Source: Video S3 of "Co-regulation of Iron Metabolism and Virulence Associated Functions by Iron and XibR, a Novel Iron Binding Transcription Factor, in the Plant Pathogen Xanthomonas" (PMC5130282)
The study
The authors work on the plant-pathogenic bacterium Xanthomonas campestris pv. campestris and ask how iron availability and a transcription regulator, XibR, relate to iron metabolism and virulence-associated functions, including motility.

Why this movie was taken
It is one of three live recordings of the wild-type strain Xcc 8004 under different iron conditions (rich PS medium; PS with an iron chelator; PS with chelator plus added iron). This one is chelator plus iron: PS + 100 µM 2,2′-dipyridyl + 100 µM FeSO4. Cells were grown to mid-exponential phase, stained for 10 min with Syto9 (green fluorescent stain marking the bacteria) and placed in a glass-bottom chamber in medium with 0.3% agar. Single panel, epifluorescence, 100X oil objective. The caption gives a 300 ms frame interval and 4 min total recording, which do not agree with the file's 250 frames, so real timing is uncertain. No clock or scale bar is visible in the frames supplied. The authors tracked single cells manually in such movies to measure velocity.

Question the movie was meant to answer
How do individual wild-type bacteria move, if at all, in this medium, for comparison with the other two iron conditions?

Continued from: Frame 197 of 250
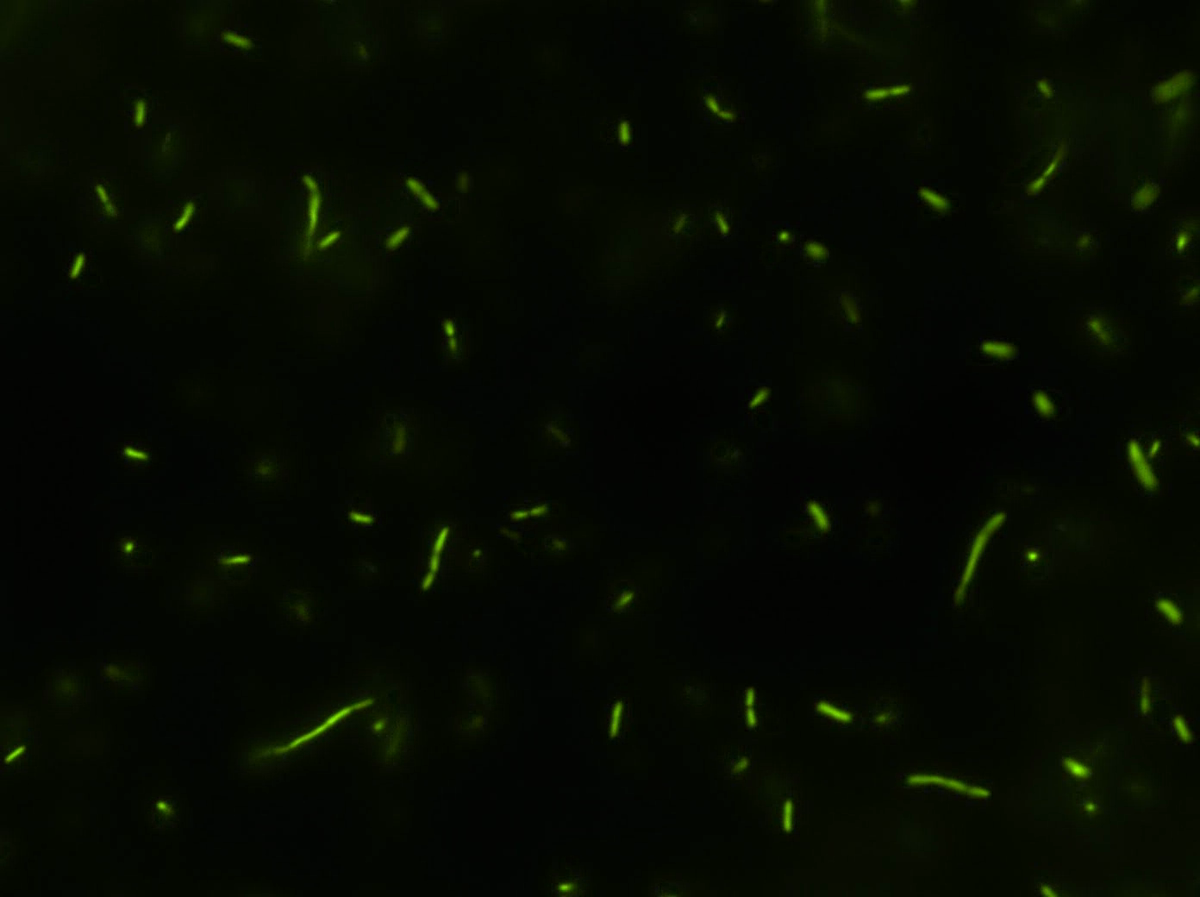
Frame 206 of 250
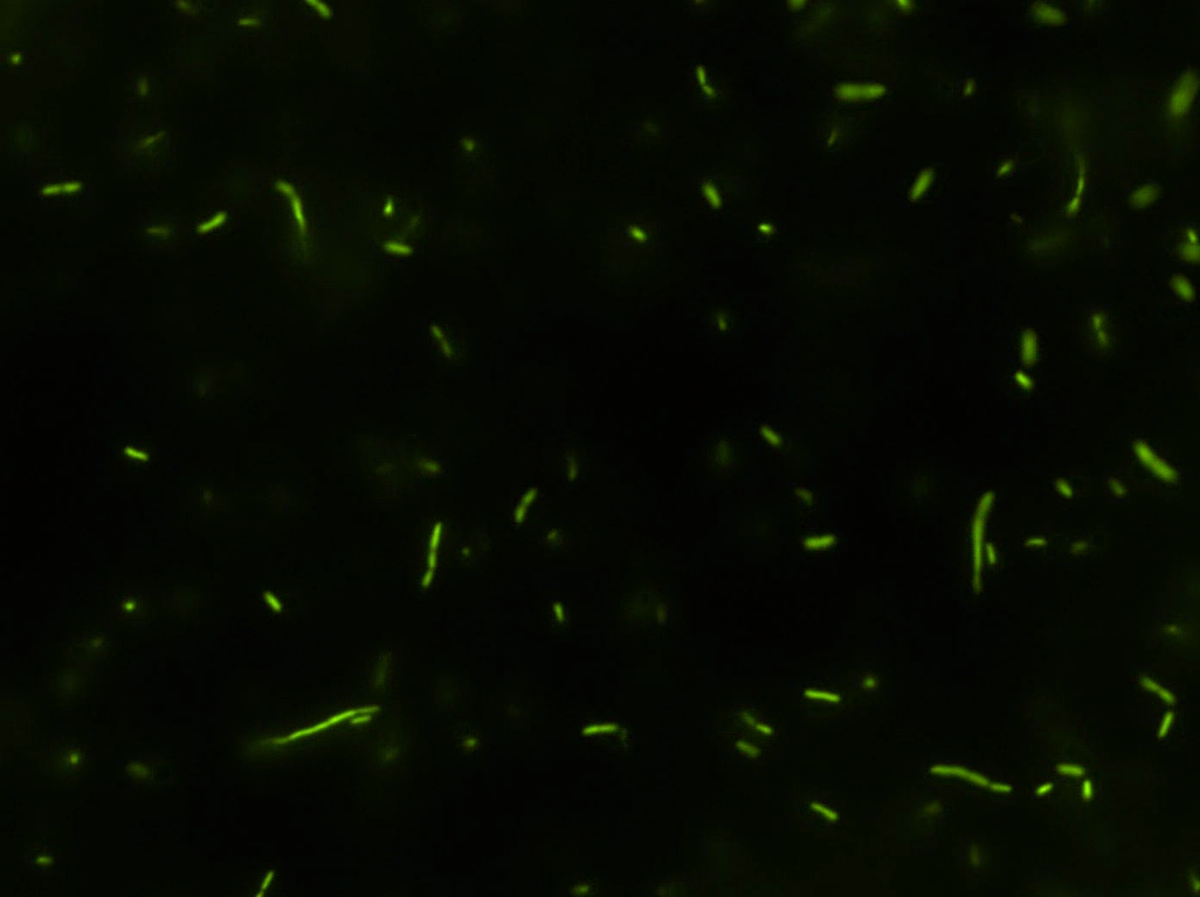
The short rods still turn far more than they travel, as thermally driven cells would. The rod left of the broad body swings through flat, steep and flat again almost in place, and I can trace no sustained straight run.

Long cells repeatedly meet short ones. Two small rods appear beside the broad body's upper end; one drifts down its flank and finally lies nearly parallel to it, as another small rod does along the long filament's end. Earlier contacts usually came apart, so these are probably chance meetings. Three rods also collect near the lower elongated cell, shifting between angles without joining.

That cell drifts slightly and bends at its joint, its end segment still attached. The top-edge form swings from flat to steep and back as one unit with its two lobes in line before it blurs. It is most likely a single constricted cell whose daughters have not separated, since the partner it met earlier had already left focus. The broad body slowly rotates to upright. The kinked body holds, and the left rod briefly steepens, then returns, consistent with restraint.

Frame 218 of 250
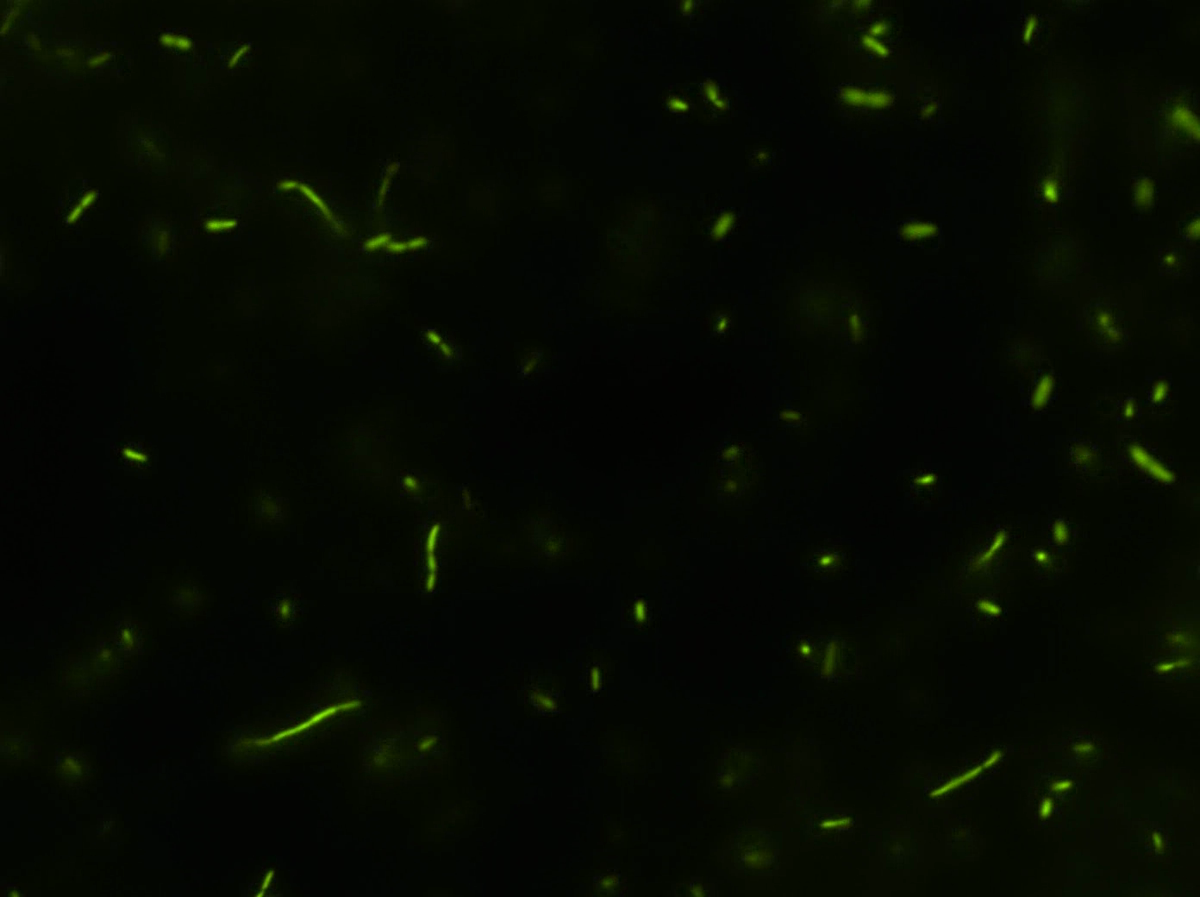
The long cells now tip out of the focal plane. The broad body leans over while its lower end thins, blurs and disappears, leaving a short sharp piece with a diffuse tail. Division would probably leave two sharp cells, so gradual tilting explains this shortening better. The thread in the upper right likewise fades to a bright spot with a hazy trail, probably as it turns towards end-on.

The lower elongated cell swings through flat to the opposite slope, then straightens, its end segment still attached. This is a large turn with little travel, which rotational diffusion can produce, although a one-way turn alone does not exclude weak propulsion.

The small rods lying beside the broad body and the long filament soon part from them. The three rods near the elongated cell crowd together, two briefly side by side, then spread out, supporting chance meetings over firm adhesion. I can trace no sustained straight run. The kinked body holds, and the left rod again steepens and returns on its spot.

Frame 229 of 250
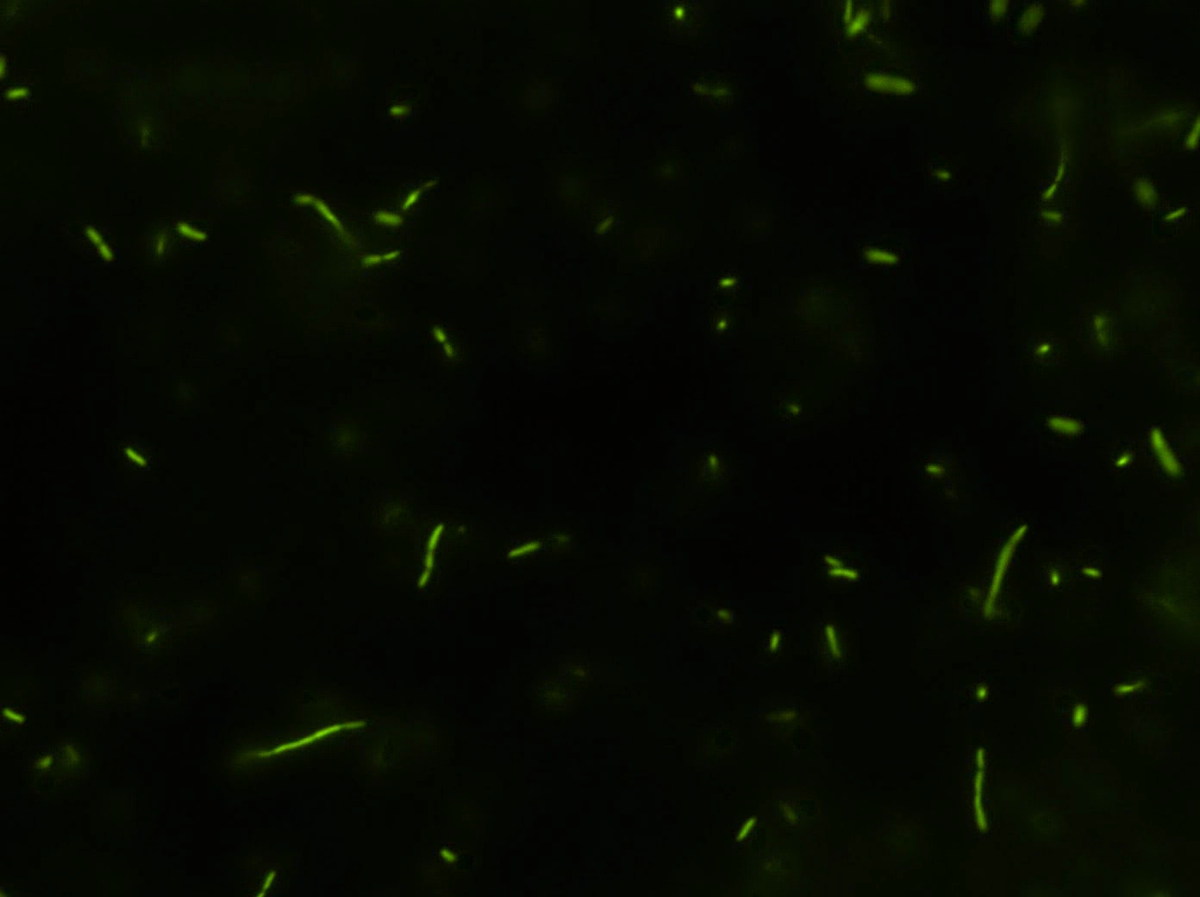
The broad body tilts back into the focal plane, confirming that it never divided. The short piece regains a thin, soft lower end almost at once, then sharpens along its whole length as it steepens. The thread in the upper right does the same more gradually, growing from a bright spot into a thin, bent strand, so both cells had only turned partly out of plane.

The lower elongated cell swings quickly from shallow to steep, passes slightly beyond upright and comes back. Its end segment stays attached at the constriction, still favouring unseparated daughters. Large turns with little travel and a partial reversal again suit thermal rotation.

Encounters remain brief. A small rod meets the broad body's lower tip and then comes away, and two rods touching end to end beside the bent upper-left body part early and turn separately. I can trace no sustained straight run, although gaps between samples could hide one. The kinked body only tilts slightly, and the left rod still pivots on its spot, so both remain restrained.

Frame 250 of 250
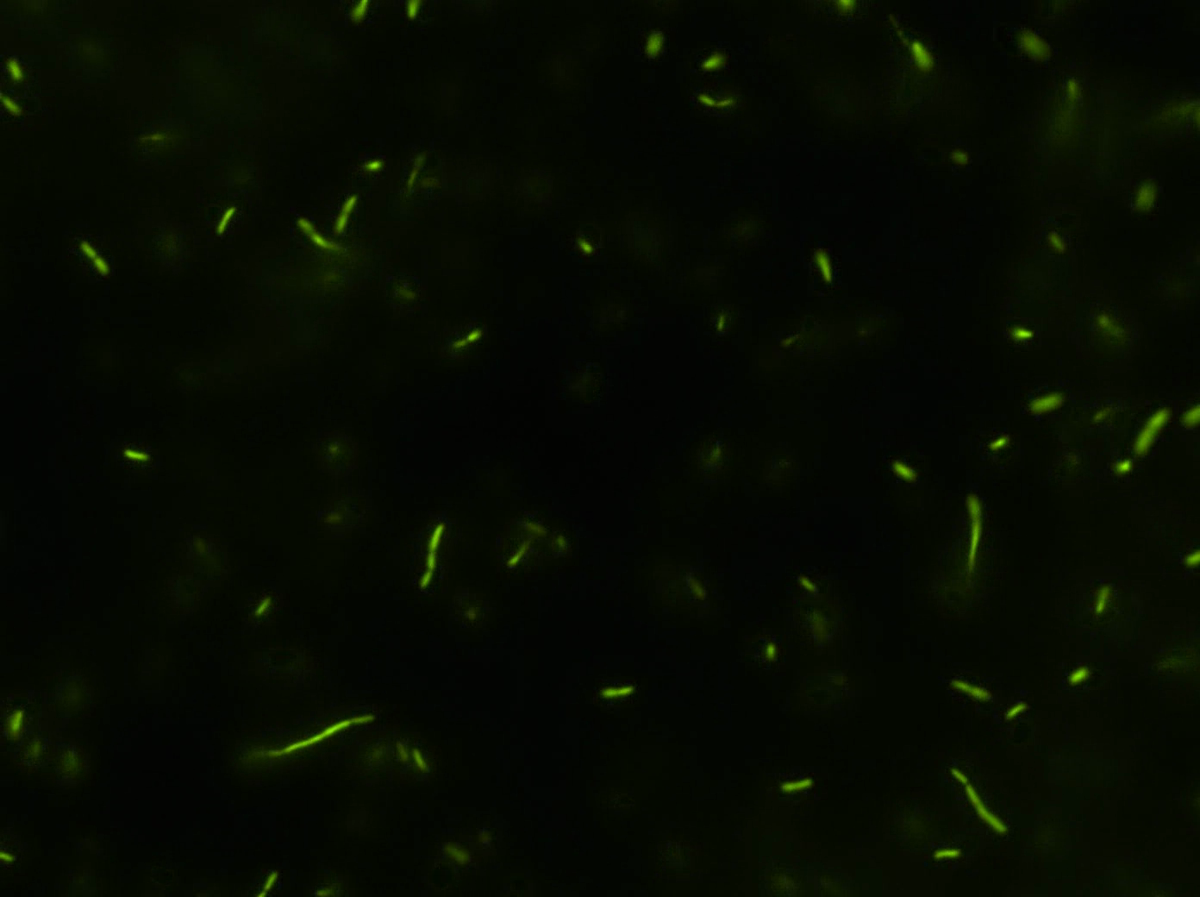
The population ends as it has mostly behaved, with rods that turn readily and wander, and none that I can trace through a straight run. The rod beside the kinked body swings from flat to upright and then forms a V with a neighbour, hardly leaving its spot.

The broad body slowly turns through upright, then its lower end softens and shortens as it dips out of focus again. The lower elongated cell leans the opposite way and bends at its joint, with its end segment still attached, so neither separates during the movie. The kinked body holds and the left rod pivots in place.

Thermal motion therefore explains most of what I can follow. A sharp rod almost always has a cell close to its place in a neighbouring frame, so fast swimmers, if present, are rare among the cells in focus; weak propulsion hidden within the random steps is harder to exclude. Whether iron changes motility cannot be judged here, since flagella are unstained, timing is uncertain and the comparison needs the other two conditions.

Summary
Wild-type *Xanthomonas* normally swims with a single polar flagellum (PMC7029496), while soft agar can confine or turn it. Equimolar iron should leave some iron unchelated by dipyridyl. Times are frame numbers because the stated timings conflict.

The short rods behave alike from frame 1 to 250. They turn and take small irregular steps, typically about a third of a body length per frame, with no memory of direction and no shared drift, as thermal motion would produce. Rod contacts form and loosen (frames 95–139); a top-edge pair met at about frame 165, briefly gapped and parted by about 190, leaving what is probably one two-lobed cell. A left rod wandered until about frame 38, then became fixed and pivoted on one spot to the end. The kinked body, after turning upright early, also held its place, so both are probably attached or trapped.

Elongated cells turned, bent and tilted with little travel. One broad body seemed to shorten at frame 218 but recovered by frame 229, having tipped out of focus. I saw no convincing division, and a constricted elongated cell kept its end segment to frame 250.

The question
The movie answers this partly. Free rods spread as a random walk: mean squared displacement grows almost in proportion to time over the first few frames, and the few straight stretches are no more numerous than chance predicts. If a rod is about 2 µm long, the spread is roughly 0.2–0.7 µm²/s for frame intervals of 1–0.3 s, about what a passive rod of that size should show in liquid. Few sharp rods (about 0.3%) lack a nearby cell in both neighbouring frames, so fast swimmers are rare in focus. Weak propulsion, or swimmers elsewhere in the sample, remain possible, so the strain is not shown to be non-motile. A velocity from such tracks would mostly measure diffusion. The recordings in rich medium and in chelator alone also show no persistent heading, but hold only seven or eight detected cells per frame, against about 65 here, too few and too uncertain in timing to judge an iron effect.

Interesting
Attachment seen as it happens: the left rod stops travelling at about frame 39. Its centre then shifts by only a few percent of a body length over tens of frames, while its axis swings within about a quarter turn. Attachment is fairly certain; its cause is not. Full turns, expected of a freely spinning flagellar tether, are absent, and bacteria held on glass by reversible tethers show confined Brownian motion (PMC5491521). Flagellum, pilus or adhesin mutants, and fast imaging with a motor inhibitor, could separate the causes. A two-lobed cell near the kinked body is held more loosely, roaming about a body length (frames 82–250).

Long, constricted cells: the lower cell keeps a hinged end segment from about frame 106 to frame 250, and the kinked body looks segmented. Delayed daughter separation is likely (moderate confidence), though end-to-end adhesion is possible. A membrane stain, z-stacks and longer growth imaging would test this, and counting such cells in each medium would test an iron link.

More sharp rods later: about 46 cells are detectable at frame 1, and about 70 at frames 40, 139 and 250, so most of the rise comes early. Cells may settle or gather near the glass, but focus drift is equally plausible (low confidence). Repeated z-stacks with fixed beads, comparing live and killed cells, would distinguish these.

